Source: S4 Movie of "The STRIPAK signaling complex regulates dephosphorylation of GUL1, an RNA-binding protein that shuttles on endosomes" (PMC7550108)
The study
The authors use Sordaria macrospora to look for proteins whose phosphorylation depends on STRIPAK, a conserved phosphatase and kinase complex. They then study one candidate, GUL1, using deletion and phosphorylation-site mutants and live fluorescence imaging.

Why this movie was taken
It is a reference recording, to be compared with movies of tagged GUL1. It shows a living hypha of a wild-type strain expressing GFP-Rab5; Rab5 is an established marker of early endosomes. No drug treatment is stated. There is one panel in greyscale, where brighter means more GFP fluorescence. It was imaged by laser-excited epifluorescence (488 nm) with a 63x objective. Exposure was 150 ms per frame, about 150 frames; the printed clock, in seconds, runs from 00.000 to 22.354. Stated display rate is 6 frames/s. Scale bar 10 µm. The GFP-Rab5 label, scale bar and clock are overlays.

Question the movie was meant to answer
Where is the GFP-Rab5 signal in the hypha, and does its position change over time; if so, how?

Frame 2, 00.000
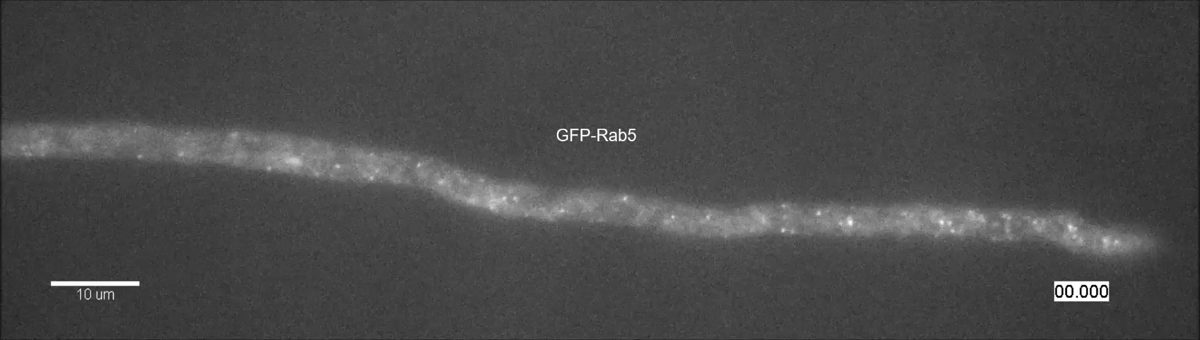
This hypha is a tip-growing tube about 4 µm wide, and its early endosomes carry the small GTPase Rab5. Rab5-GTP sits on the membrane of these endosomes, which receive endocytosed cargo, while Rab5-GDP can be extracted into the cytosol. In other filamentous fungi such as *Ustilago* and *Aspergillus*, early endosomes shuttle in both directions along microtubules, with kinesin-3 driving them toward plus ends and dynein toward minus ends. In *Ustilago* they also carry mRNAs, ribosomes and RNA-binding proteins as hitchhikers. That makes this recording a useful reference for GUL1, an RNA-binding protein that might travel the same way. The movie asks whether Rab5 endosomes move here, and in which directions.

At the start, GFP-Rab5 marks many small puncta along the roughly 130 µm of hypha in view, so early endosomes populate the whole visible stretch, not only the tip. Several bright ones, some clustered, lie in the region behind the apex, but the last 4–5 µm shows only diffuse signal. The haze between puncta is probably cytosolic GFP-Rab5 plus out-of-focus endosomes, which epifluorescence does not reject. Darker patches may be organelles that exclude the protein, such as nuclei or vacuoles. One frame cannot show which endosomes are moving.

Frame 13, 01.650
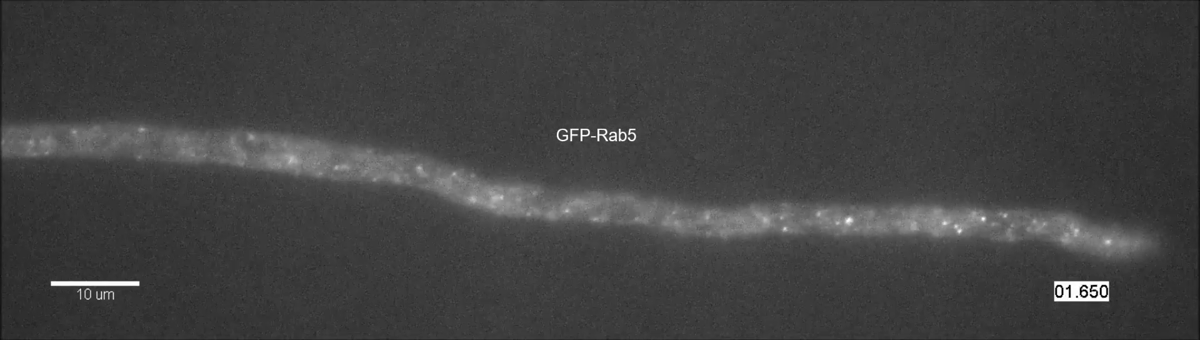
Over these 1.65 s the Rab5 endosomes behave in different ways: some barely move, while others already run along the hypha in both directions. In the subapical cytoplasm, many bright puncta stay in place or creep. The brightest one holds its position, and a neighbouring pair nearer the apex shifts only about 0.5 µm tipward, keeping its spacing fairly constant. That slow, shared displacement could be cytoplasmic drift or constrained motion, and it isn't evidence of motor-driven runs. Just ahead of that pair, a row of Rab5 signal lying across the hypha breaks up, so it was probably a chance alignment of endosomes rather than a stable septum.

Farther back, runs can be followed. Well behind the bend, one endosome travels about 2.5 µm rearward along the cell edge in 0.9 s. At the bend another moves about 2 µm rearward in just under 1 s, then stops and stays. Just tipward of the bend, a third probably advances 1–2 µm toward the apex and joins a stationary neighbour. Speeds of roughly 2–4 µm/s and opposite directions fit motor transport and not flow. The extreme apex stays diffuse.

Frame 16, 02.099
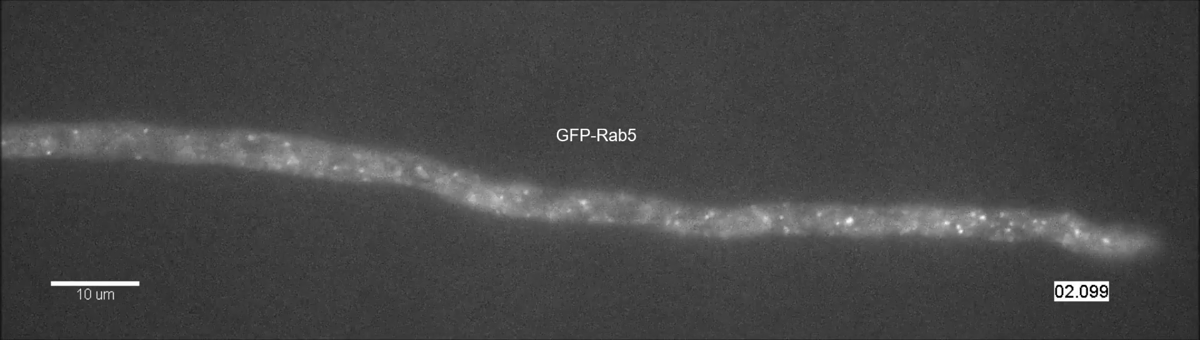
Over this 0.45 s a few Rab5 endosomes move off toward the apex while most shift only by small, unequal steps. Behind the bend, a punctum separates from a stationary companion and moves about 2 µm tipward, and beyond the bend another travels over 1 µm tipward along the cell edge. At roughly 4 µm/s, both are directed and fast enough to be motor-driven runs, and the companion left in place rules out flow as the cause.

Nearer the apex the movements are smaller. The foremost bright endosome slips about 0.3 µm rearward, the pair farther back creeps perhaps 0.2 µm tipward, and the brightest subapical endosome holds position. These could be short motor-driven steps or jostling of tethered endosomes.

Where the hypha narrows behind the apex, two adjoining Rab5 puncta become one brighter spot. Early endosomes can fuse through Rab5 effectors and SNAREs, but overlap in projection would look the same.

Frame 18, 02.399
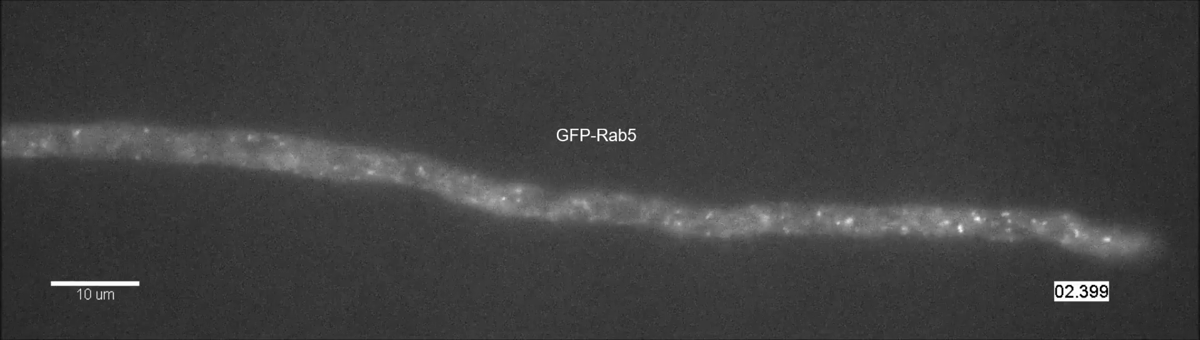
Most Rab5 endosomes stay nearly in place over this 0.3 s, while a few run independently of their neighbours. Behind the bend, the endosome moving toward the apex advances another 1 µm, keeping a pace above 3 µm/s while its former companion stays put. That continued, straight movement fits transport along one microtubule. Subapically, the foremost endosome and the brightest one hold position, although the latter dims, perhaps by shifting slightly out of focus. The bright endosome beside the subapical pair slips roughly 0.5 µm rearward. The pair itself closes up into one elongated spot lying across the hypha, which could be docking or fusion, or simply two endosomes closer than the optics can separate.

At the bend, one endosome stays put while a bright neighbour moves about 0.8 µm rearward, stretching and dimming midway as a fast-moving endosome would during the exposure. That is nearly 3 µm/s, so runs in opposite directions coexist. A compact Rab5 spot ahead of the bend spreads into a dimmer patch, so its endosomes probably separated or defocused.

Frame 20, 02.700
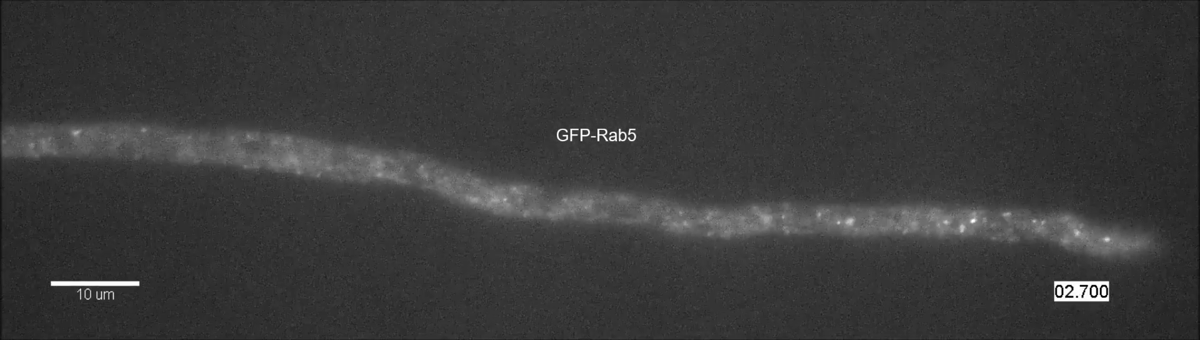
Most Rab5 endosomes remain paused or confined over this 0.3 s, but individual ones keep moving in opposite directions. One bright subapical endosome slides rearward about 0.4 µm in all, while the foremost endosome and several neighbours hold position. That local, steady step at about 1.5 µm/s resembles a motor-driven run more than jostling or bulk flow. Behind the bend, the tipward runner covers another 1.1 µm at nearly 4 µm/s, and farther toward the apex a second endosome begins to advance by about 0.4 µm. Which motor carries each is a guess, since the microtubule polarity here is not visible.

The bright elongated spot just behind the rearward mover stays in place but dims and loses its compact outline, so its endosomes are probably leaving the focal plane or separating, and stable fusion is not supported. At the bend, the endosome that had stepped rearward creeps about 0.5 µm farther and slows, as if its motor were stalling, while others nearby fade, probably through defocus.

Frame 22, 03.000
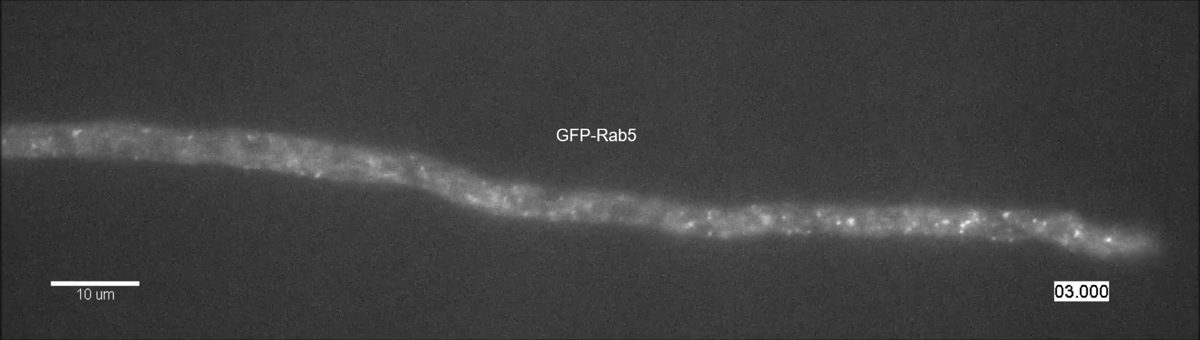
The bright subapical endosome keeps travelling rearward, which strengthens the case for a motor-driven run. It advances about 0.2 µm in the first half of this interval and nearly 0.4 µm in the second. With the previous step, that makes roughly 1 µm in one direction over 0.6 s, while the foremost endosome and neighbours toward the apex stay put, arguing against bulk flow.

It closes on the elongated spot behind it, which now resolves into at least two Rab5 puncta. That supports separate, clustered endosomes, not one fused compartment. Together they form an oblique chain across the hypha. The endosomes could be lining up on a shared microtubule, or meeting in projection at different depths; no track is visible to decide.

Two endosomes move the other way. The runner behind the bend advances another 1.2 µm toward the apex, and the one between the bend and the subapical cytoplasm adds about 0.6 µm. Traffic is therefore bidirectional already, while the apex remains diffuse.

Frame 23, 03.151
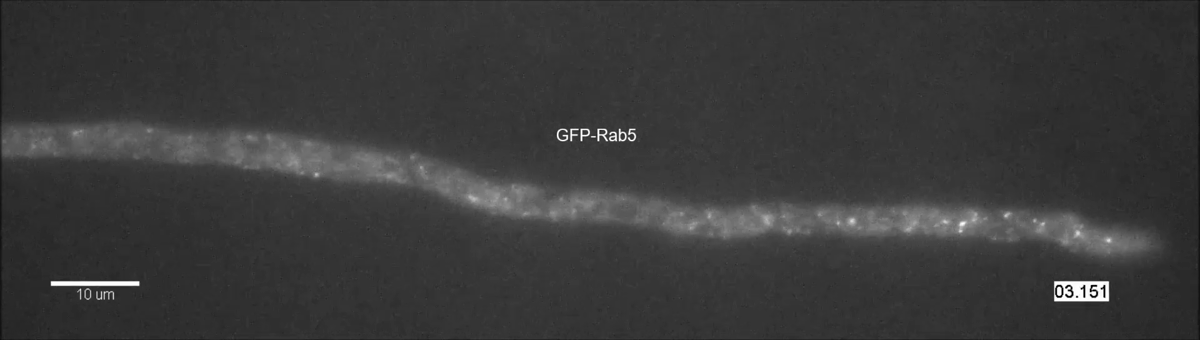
The clustered Rab5 endosomes in the subapical region close up further over this 0.15 s. The oblique chain shortens from its tipward side: two neighbouring puncta now form one bright, compact spot, while the punctum nearest the cell edge stays separate. The tipward member, possibly the endosome that had been running rearward, probably moved about 0.5 µm to reach its neighbour. That would be roughly 3 µm/s, within the range of motor-driven transport in other fungi, but one step cannot establish the path. The spot could be docking, the start of fusion or overlap in depth, and because this cluster has already merged and resolved once, contact or overlap is the safer reading.

Around it, the bright endosome toward the tip, the next pair and the foremost endosome all hold position, so the rearrangement is local and not cytoplasmic flow. Faint puncta along the nearby cell edge blur, but image smoothing could cause that, so it isn't evidence of Rab5 leaving membranes.

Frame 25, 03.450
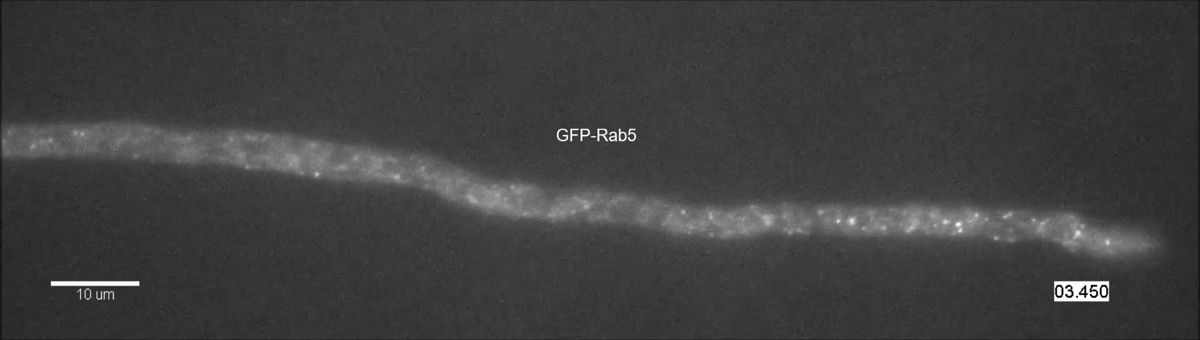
The merged spot in the subapical cluster now behaves as one unit. It rounds up from an elongated shape and slides rearward about 0.4 µm over 0.3 s. The punctum beside it at the cell edge stays put, as do the foremost endosome and the bright one at the shoulder behind the apex, so this is local movement and not cytoplasmic flow. At roughly 1.3 µm/s, it could be a short motor-driven run continuing the earlier rearward steps. Its compact shape fits two endosomes docked or fused, but one of them fading from focus would also round the spot and shift its centre.

Elsewhere, some Rab5 endosomes change brightness more than position. One along the cell edge sharpens in place, supporting blur, not Rab5 loss, for the earlier fading there, and a bright punctum at the bend fades; probably they cross the focal plane. Behind the bend, the tipward runner resumes after a brief slowing and advances about 0.7 µm, so a motor-driven endosome can slow and continue in the same direction.

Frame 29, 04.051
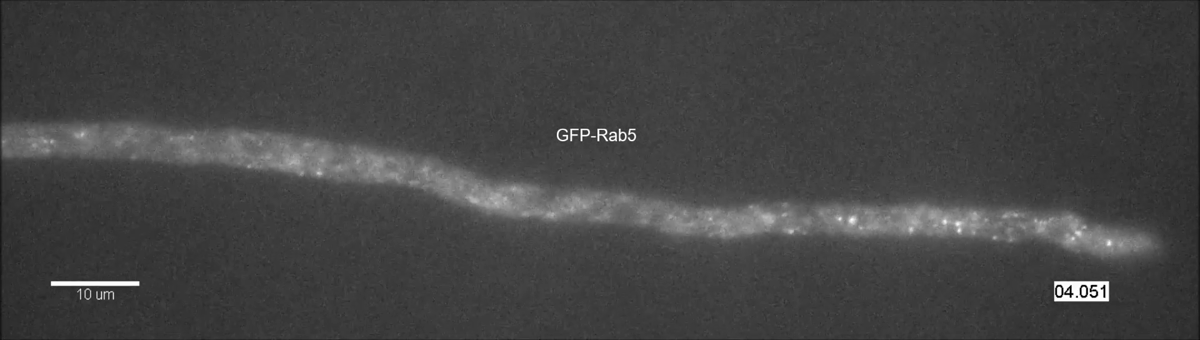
Most Rab5 endosomes near the apex pause over this 0.6 s. The foremost endosome and the bright one at the shoulder stay within about 0.2 µm of their starting points, with no sustained displacement. The subapical cluster that had been slipping rearward also stays in nearly the same place, so that movement did not become a long run. If a motor drove it, it probably stopped, detached or became tethered.

Behind the bend, by contrast, the tipward runner covers about 2 µm along the cell edge, near 3 µm/s. It has now travelled over 8 µm in one direction in about 2.4 s, past slower endosomes, which is hard to explain without a motor on a continuous track.

Local arrangements behind the shoulder change mostly in the last 0.15 s, when an elongated spot gives way to a row of small puncta about 2 µm long and another short row sharpens nearer the shoulder. The rows could be endosomes spreading along a shared track, but better focus or less smoothing could equally have revealed puncta already there.

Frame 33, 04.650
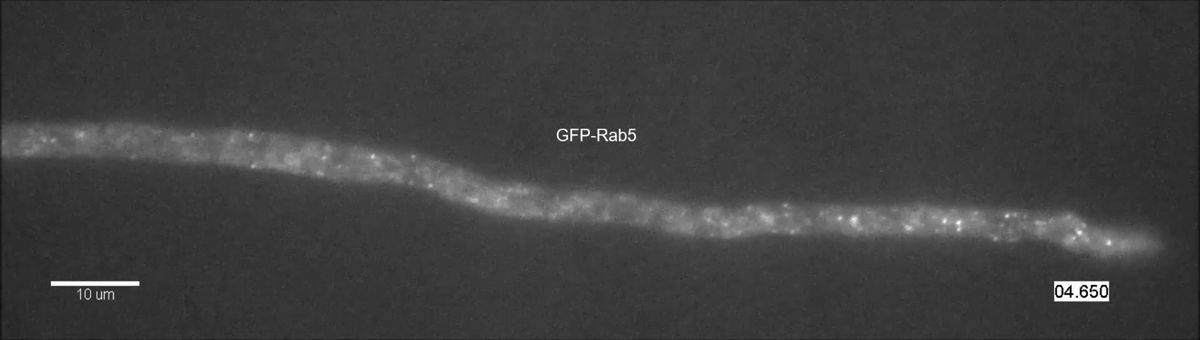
Most Rab5 endosomes near the apex stay paused or confined over this 0.6 s: the foremost one and the brightest subapical one hold position, and the subapical cluster keeps its place as neighbouring spots. This extended pause supports tethering or motor detachment after the earlier rearward steps. At the shoulder, an endosome brightens and then remains bright, so it probably rose into focus or met a neighbour. The short rows behind the shoulder persist, which makes a momentary sharpening artefact less likely.

Entering the bend, an endosome runs about 2 µm tipward along the cell edge at roughly 3 µm/s. It is probably the runner followed from behind the bend, although other Rab5 signal close to its path leaves one step uncertain; if so, it has covered more than 10 µm without turning back. Another endosome well behind the brightest subapical one also advances tipward, by about 1.5 µm in the last 0.45 s. Runs thus continue in the older cytoplasm while endosomes near the apex rest.

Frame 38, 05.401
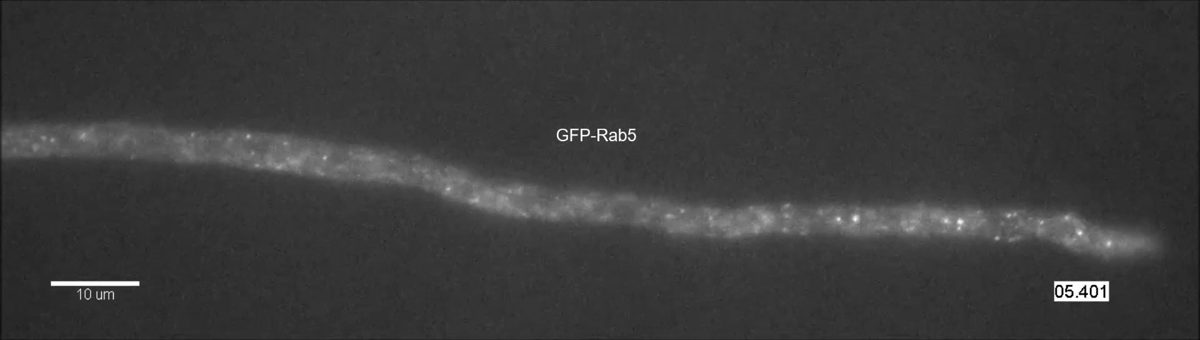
Rab5 endosomes run tipward in two parts of the hypha while most stay paused. On the cell edge behind the shoulder, a punctum brightens, perhaps as a second endosome meets it. The spot then stretches into a streak toward the apex and resolves into a punctum that keeps its place and a bright one about 1.5 µm tipward. Covered in about 0.45 s, that distance gives roughly 3 µm/s. Brightness exchange among close, stationary endosomes could mimic this, so the path is not certain.

At the bend, the tipward runner advances another 2 µm, then halts beside the Rab5-rich region there and stays bright for the last 0.15 s. Motor detachment, the end of a microtubule or capture by other membranes could stop it. If it is the same endosome throughout, it travelled nearly 13 µm in under 4 s.

The pair on the opposite edge, the brightest shoulder endosome, the foremost one and the subapical cluster all stay within about 0.2 µm, which rules out bulk flow. Prolonged pausing therefore coexists with fast, directed movement.

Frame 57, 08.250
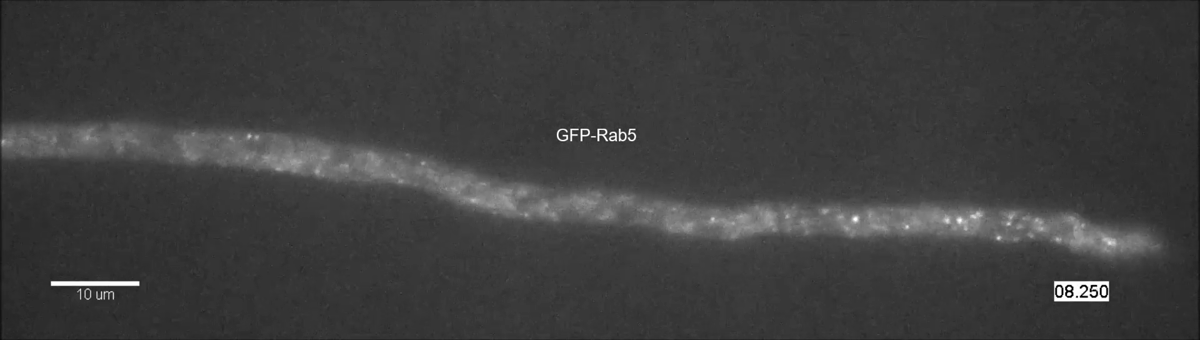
One Rab5 endosome makes a long rearward run here. It leaves the cell edge at the shoulder at about 5.55 s, passes a bright, stationary endosome near 6.3 s and reaches the paused pair behind the shoulder by 7.2 s, covering about 6 µm at 3–4 µm/s. Moving past a neighbour that stays put is strong evidence for a motor on its own track. On arrival the pair and the newcomer appear as one bright spot near 7.4 s, then spread into several puncta, which favours transient contact or overlap over fusion. Just tipward of the bend, another endosome runs nearly 3 µm toward the apex between 5.85 and 7.05 s, so traffic stays bidirectional.

A slower movement occurs too. From about 6.8 s, a punctum tipward of the subapical cluster closes on its bright, stationary member, covering roughly 0.8 µm in 1.5 s; intermittent motor pulling against a tether could do this. An endosome anchored at one edge does not move. The bright shoulder endosome fades in place over about 1.3 s, more likely a focus change than Rab5 release.

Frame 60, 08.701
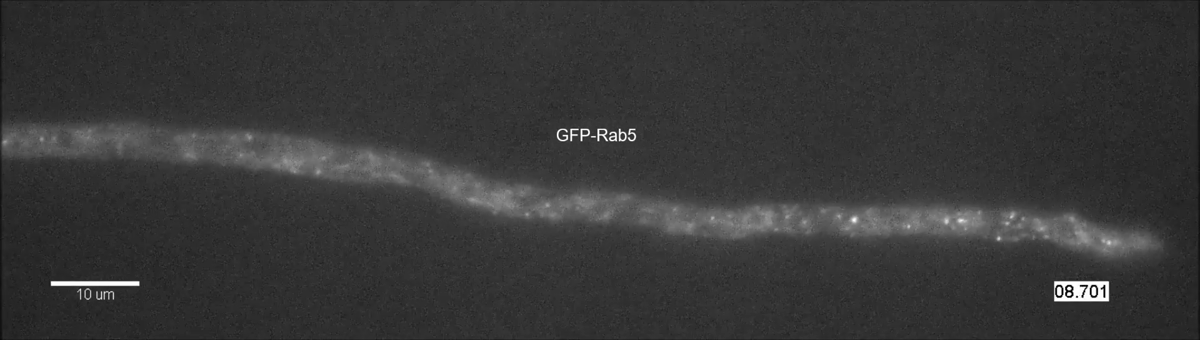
Another Rab5 endosome runs rearward from the shoulder, this time along the opposite cell edge. It moves away from the apex in three similar, successive steps, about 1.3 µm in 0.45 s. That is nearly 3 µm/s, and its steady direction and pace fit motor transport along one microtubule much better than jostling; repeated departures from the shoulder suggest that several tracks lead rearward from there. In other fungi, microtubules near the apex mostly point their plus ends tipward, so dynein would be a reasonable guess; neither motor nor polarity is visible here. The endosome dims as it travels, perhaps leaving focus or smeared by its movement during exposure.

An anchored endosome farther back on the same edge does not shift, and the foremost endosome holds position, so cytoplasmic flow is not carrying the runner. In the subapical cluster, a punctum approaches the bright stationary member and is then lost in haze. That member later elongates, probably because the two meet, although the link is insecure.

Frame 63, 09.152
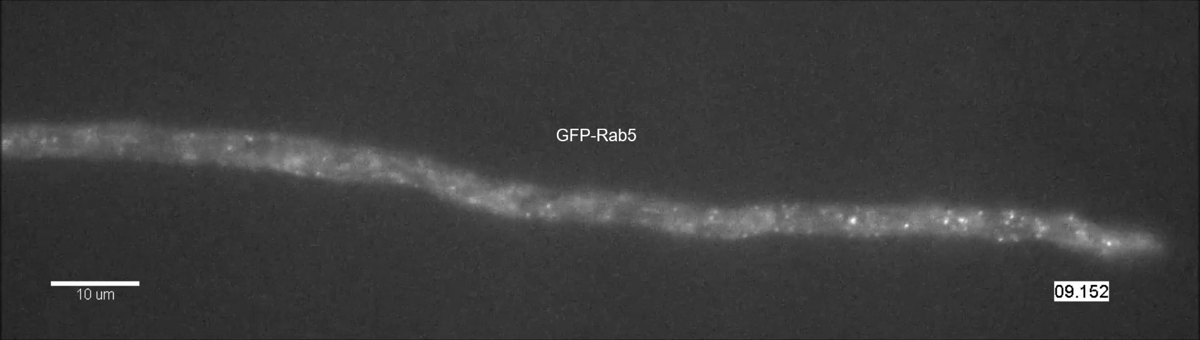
One Rab5 endosome travels rearward and then pauses, so this interval shows a run with a visible stop. Near the cell edge behind the shoulder, a dim punctum moves away from the apex in two similar steps, about 0.8 µm in 0.3 s, then stays put beneath a stationary cluster. It is probably the runner from the previous interval; if so, it covered about 2 µm in one direction at nearly 3 µm/s. That strengthens the case for motor transport along one microtubule. The stop could be motor detachment, tethering or contact with the cluster, and the two remain distinguishable, so nothing here shows fusion.

The foremost endosome and the group on the opposite edge hold position. The anchored endosome farther back dims in place, probably through defocus. In the subapical cluster, the elongated bright member briefly rounds up and stretches again, which fits close endosomes changing overlap better than stable fusion. No tipward run is evident.

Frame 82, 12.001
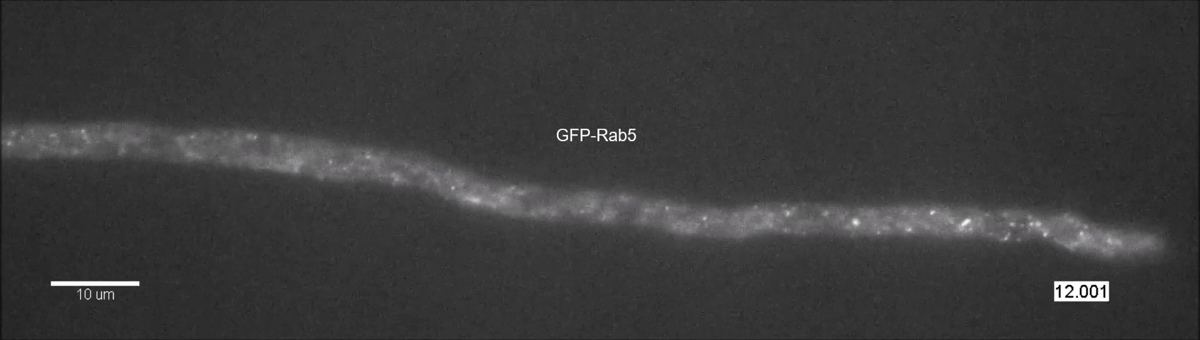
The subapical cluster gathers into a compact, oblique rod of Rab5 signal about 1.3 µm long while its centre shifts by less than 0.5 µm. From about 10.5 to 11.3 s it forms an arch with puncta beneath it, roughly 1.5 µm across, and by 11.6 s the bright rod stands out. This slower gathering suggests endosomes docked or aligned on a shared track; a ring-like enlarged endosome seen at an angle could also form the arch.

Runs continue around it. On the nearby cell edge, one endosome runs rearward about 1.8 µm from 9.3 to 10.2 s, near 2 µm/s. From 10.8 s, a dimmer one leaves the side of the anchored edge endosome and moves about 2.5 µm rearward toward the cluster before it is lost in the cluster's haze. Behind the bend, another starts tipward at about 11.4 s and covers over 1.5 µm.

The punctum behind the cluster creeps slightly tipward, then fades by about 11.8 s. The brightest subapical and the anchored edge endosomes barely move, arguing against flow. The foremost one fades, and Rab5 signal brightens at the bend, most simply through focus changes.

